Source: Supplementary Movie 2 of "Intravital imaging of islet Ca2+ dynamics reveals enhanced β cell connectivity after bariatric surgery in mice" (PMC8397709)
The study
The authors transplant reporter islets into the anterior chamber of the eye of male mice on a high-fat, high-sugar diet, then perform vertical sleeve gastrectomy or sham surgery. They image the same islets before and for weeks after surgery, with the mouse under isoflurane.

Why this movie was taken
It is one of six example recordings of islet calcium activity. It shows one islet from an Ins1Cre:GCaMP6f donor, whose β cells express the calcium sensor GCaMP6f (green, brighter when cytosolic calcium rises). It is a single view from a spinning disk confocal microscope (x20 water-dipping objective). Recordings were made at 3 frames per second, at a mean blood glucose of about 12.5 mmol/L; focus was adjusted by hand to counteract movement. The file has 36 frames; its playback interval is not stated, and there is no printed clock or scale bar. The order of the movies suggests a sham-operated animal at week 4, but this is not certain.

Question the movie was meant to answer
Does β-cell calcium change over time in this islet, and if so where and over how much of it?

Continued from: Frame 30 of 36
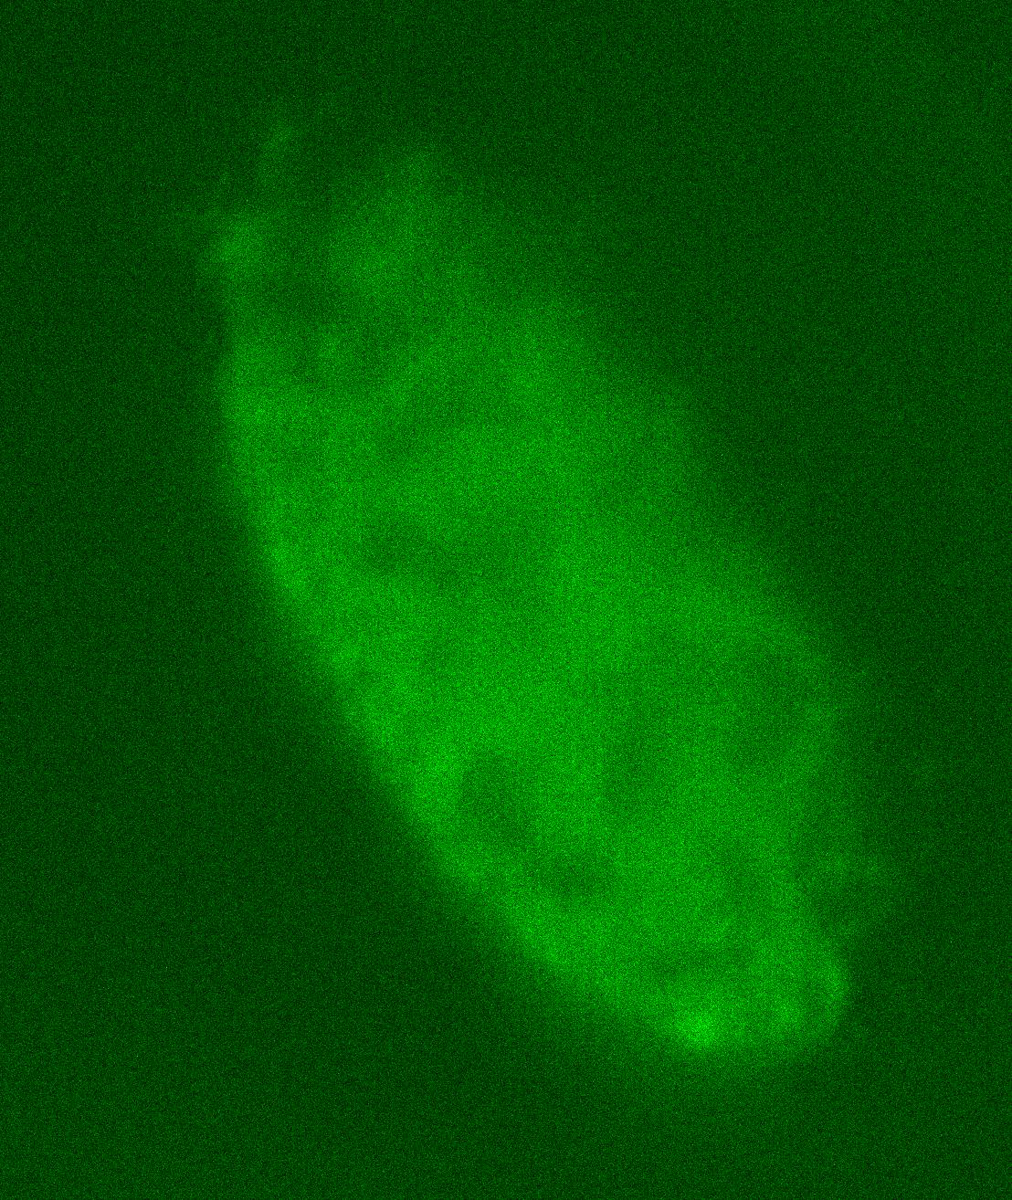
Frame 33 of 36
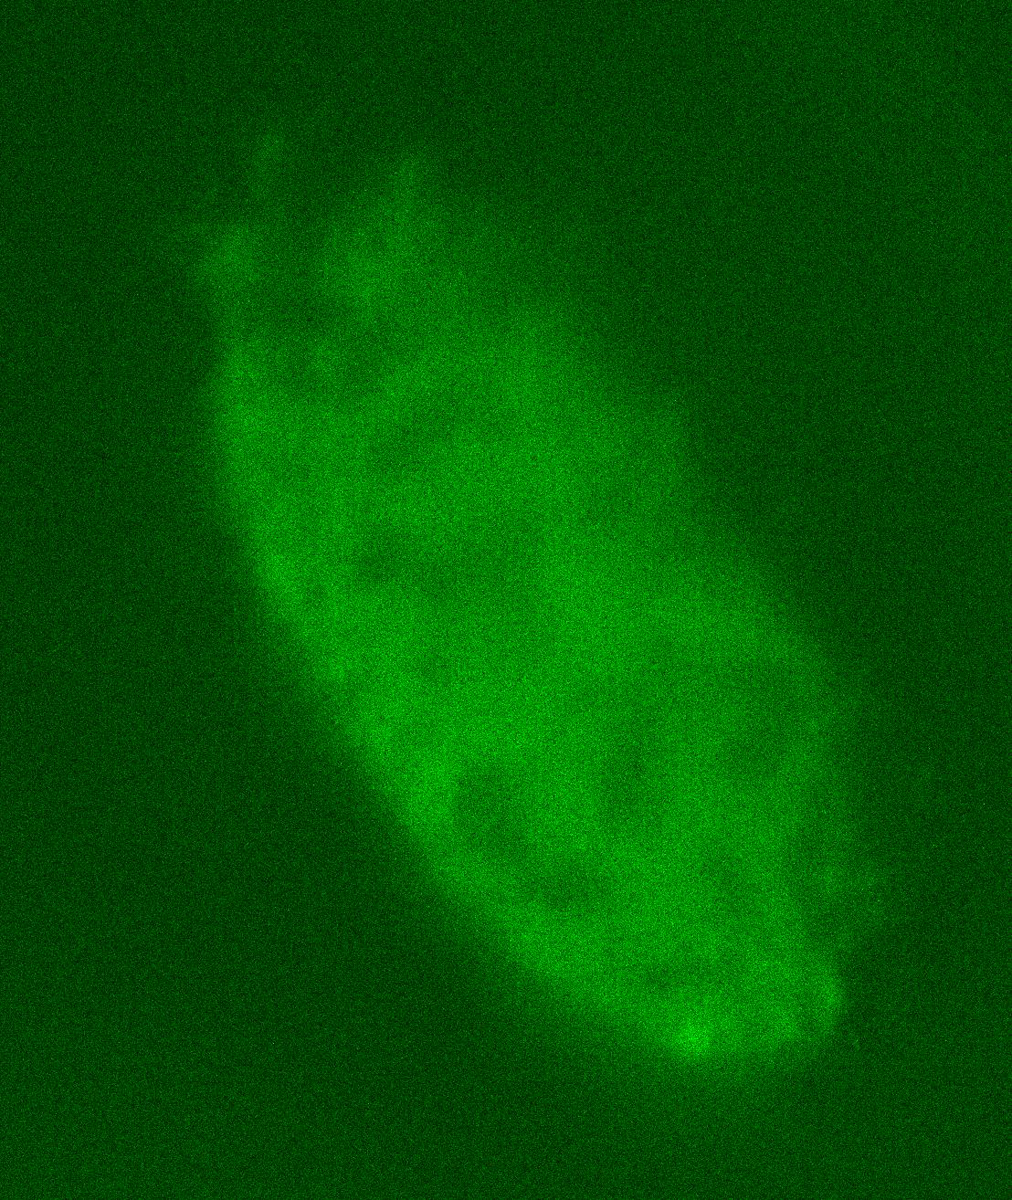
The β cells stay at their low, fairly even calcium level through a stretch in which the vessel-like gaps and the lower-pole cell remain visible in every frame. No slip like those at frames 24 and 29 interrupts it, so this is a better test for a second response than the preceding frames, and none appears: no cell group lights up and no front crosses the islet.

GCaMP6f drifts down slightly, but the empty space around the islet does the same at first, so little of the drift is calcium. The responsive half settles about 5–7% above its starting level, hardly different from flat. A trace of calcium still being cleared, or a slightly different depth from that at the start, would look the same.

The coupled cells have probably stayed repolarised, with calcium entry and removal near balance. After a decline that took about ten frames, no new rise follows within this quiet stretch, so the regional response was not part of a very rapid oscillation; a slower one would need a longer recording.

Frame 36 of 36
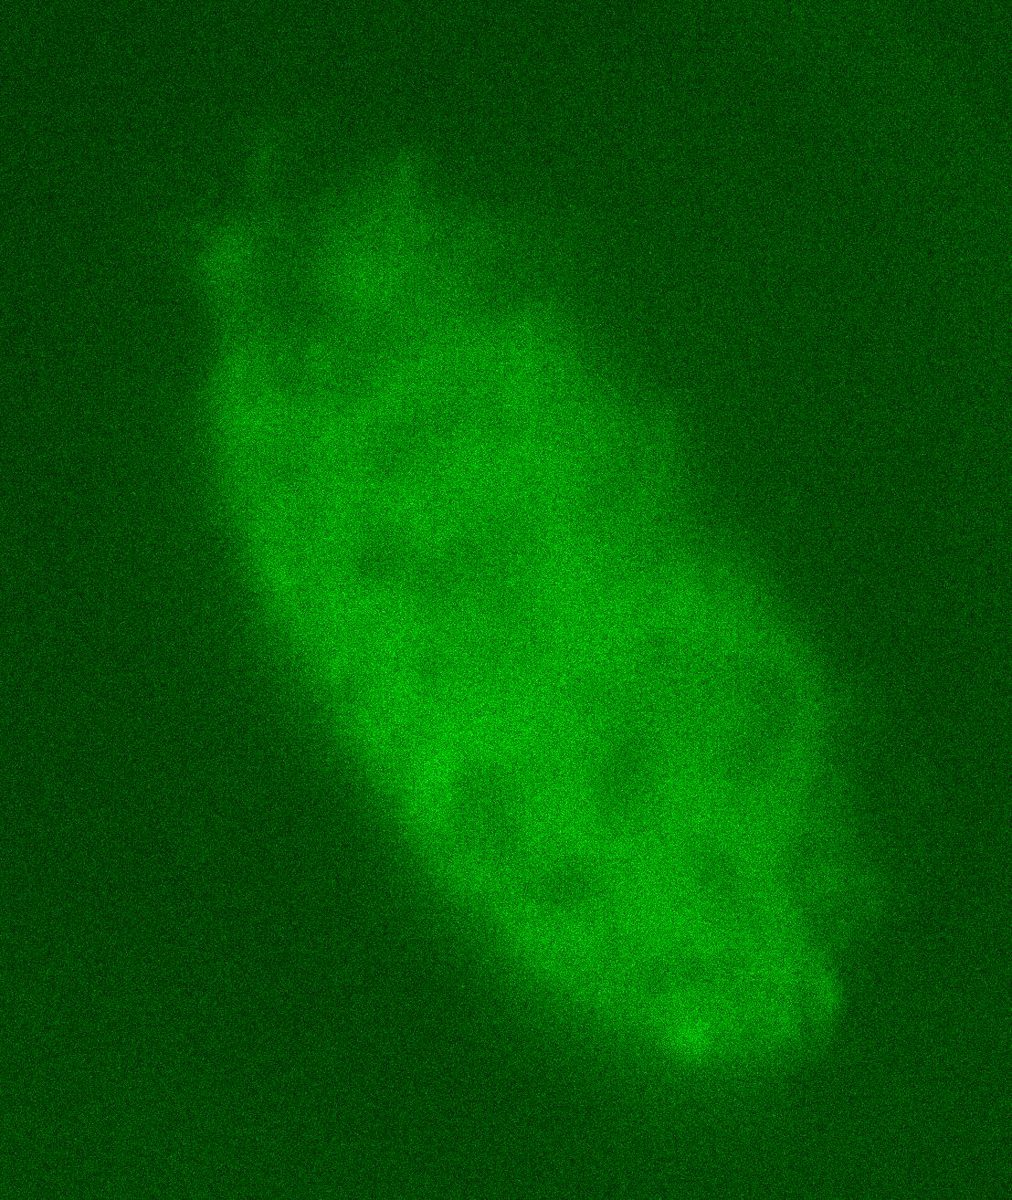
The β cells end the recording at the low, steady calcium level they have held since about frame 30. GCaMP6f brightens slightly at frame 35, but so does the empty space around the islet, and relative to that the cells are flat, with the lower-pole cell and vessel-like gaps in place.

At frame 36 the interior brightens further while the gaps partly fill, the flank cells blur and the lower-pole cell fades. Most of the brightening is again shared with the empty space around the islet, and the blur matches the earlier slips, so this is probably another breathing movement, seven frames after the last and slightly later than the usual five or six. Nothing suggests a new calcium rise, although no later frame tests it.

Over the whole movie there is one calcium response: β cells over about two-thirds of the imaged section, in the lower and middle islet, raise GCaMP6f from frame 10, hold about 70% above the starting level from frame 13 to frame 20, and come down by about frame 30. Focus slips in the quiet periods change the interior by less than about a tenth, so they cannot account for it. Gap-junction-coupled cells depolarising and repolarising together are the probable cause. The upper third was never clearly recruited, and no wave crossed the whole islet.

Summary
In β cells, glucose metabolism closes K-ATP channels, the membrane depolarises and calcium enters to trigger insulin release; connexin 36 junctions let neighbours respond together. Here the β cells began at a moderate, even GCaMP6f level (frames 1–9). From frame 10, cells in the lower and middle islet brightened together. They were clearly raised by frame 12, held about 70% above the starting level from frame 13 to frame 20, and then declined, quickly at first and more slowly later, to within a tenth of the starting level by about frame 30. If the file keeps 3 frames per second, they rose in about 1 s, stayed raised for over 2 s and took about 3 s to recover. The upper third changed little.

Brief focus slips, probably breaths, recurred near frames 7, 13, 19, 24, 29 and 36. The brightest frame, 19, coincides with the deepest slip, and the sensor-free gaps brighten in it too, so much of that peak is light from another depth. The plateau itself is not: slips in quiet periods change the interior by less than about a tenth. The whole field, including the empty space around the islet, also fluctuates by several per cent, which explains the shared dimming and brightening at frames 1–4, 17, 26–27 and 35–36. Voltage was not measured, so depolarisation is inferred.

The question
Yes: β-cell calcium rose and fell once, over about two-thirds of the imaged islet section. Frames 10–12 show the onset, frames 13–20 the raised state, frames 21–29 the decline, and frames 30–35 the quiet period. The response was nearly simultaneous. Mid-islet cells reached half of their rise perhaps half a frame after the lower half, which could be a short spread, but no front could be followed at this rate. The upper third was not clearly recruited, so this was a regional response and not an islet-wide wave. The location and time course are clear; the exact peak is not. One plane and one event cannot show whether the response repeats or spreads in depth.

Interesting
The active territory ends at a fairly abrupt oblique border across mid-islet, present throughout the plateau. Weak coupling or lower excitability beyond it could stop the spread. In other work, hyperglycaemia from high-fat feeding gave engrafted islets incomplete and abortive calcium waves [PMC11996457], and this islet, also in a mouse on such a diet, could be an example. I am fairly sure of the border and unsure of its cause. Repeated volumetric imaging, photobleaching recovery of a junction-permeant dye, and connexin 36 staining could test it.

Cells near the lower pole rose highest and came down last, while mid-islet cells levelled off earlier and fell sooner. The lower cells may be more strongly driven by glucose; in other islets, wave starts have been linked to regions of higher excitability and glucose metabolism [PMC5743929]. Confidence is low to moderate, since tilt could favour one end. NAD(P)H imaging together with a calcium-insensitive reference fluorophore would test it.

The largest sensor-free gaps lie in the responsive half. If they are vessels, better perfusion might bring more glucose to these cells. Confidence is low, because they could be non-β cells or simply a matter of the section. Labelled dextran with calcium imaging, then hormone staining, would tell.

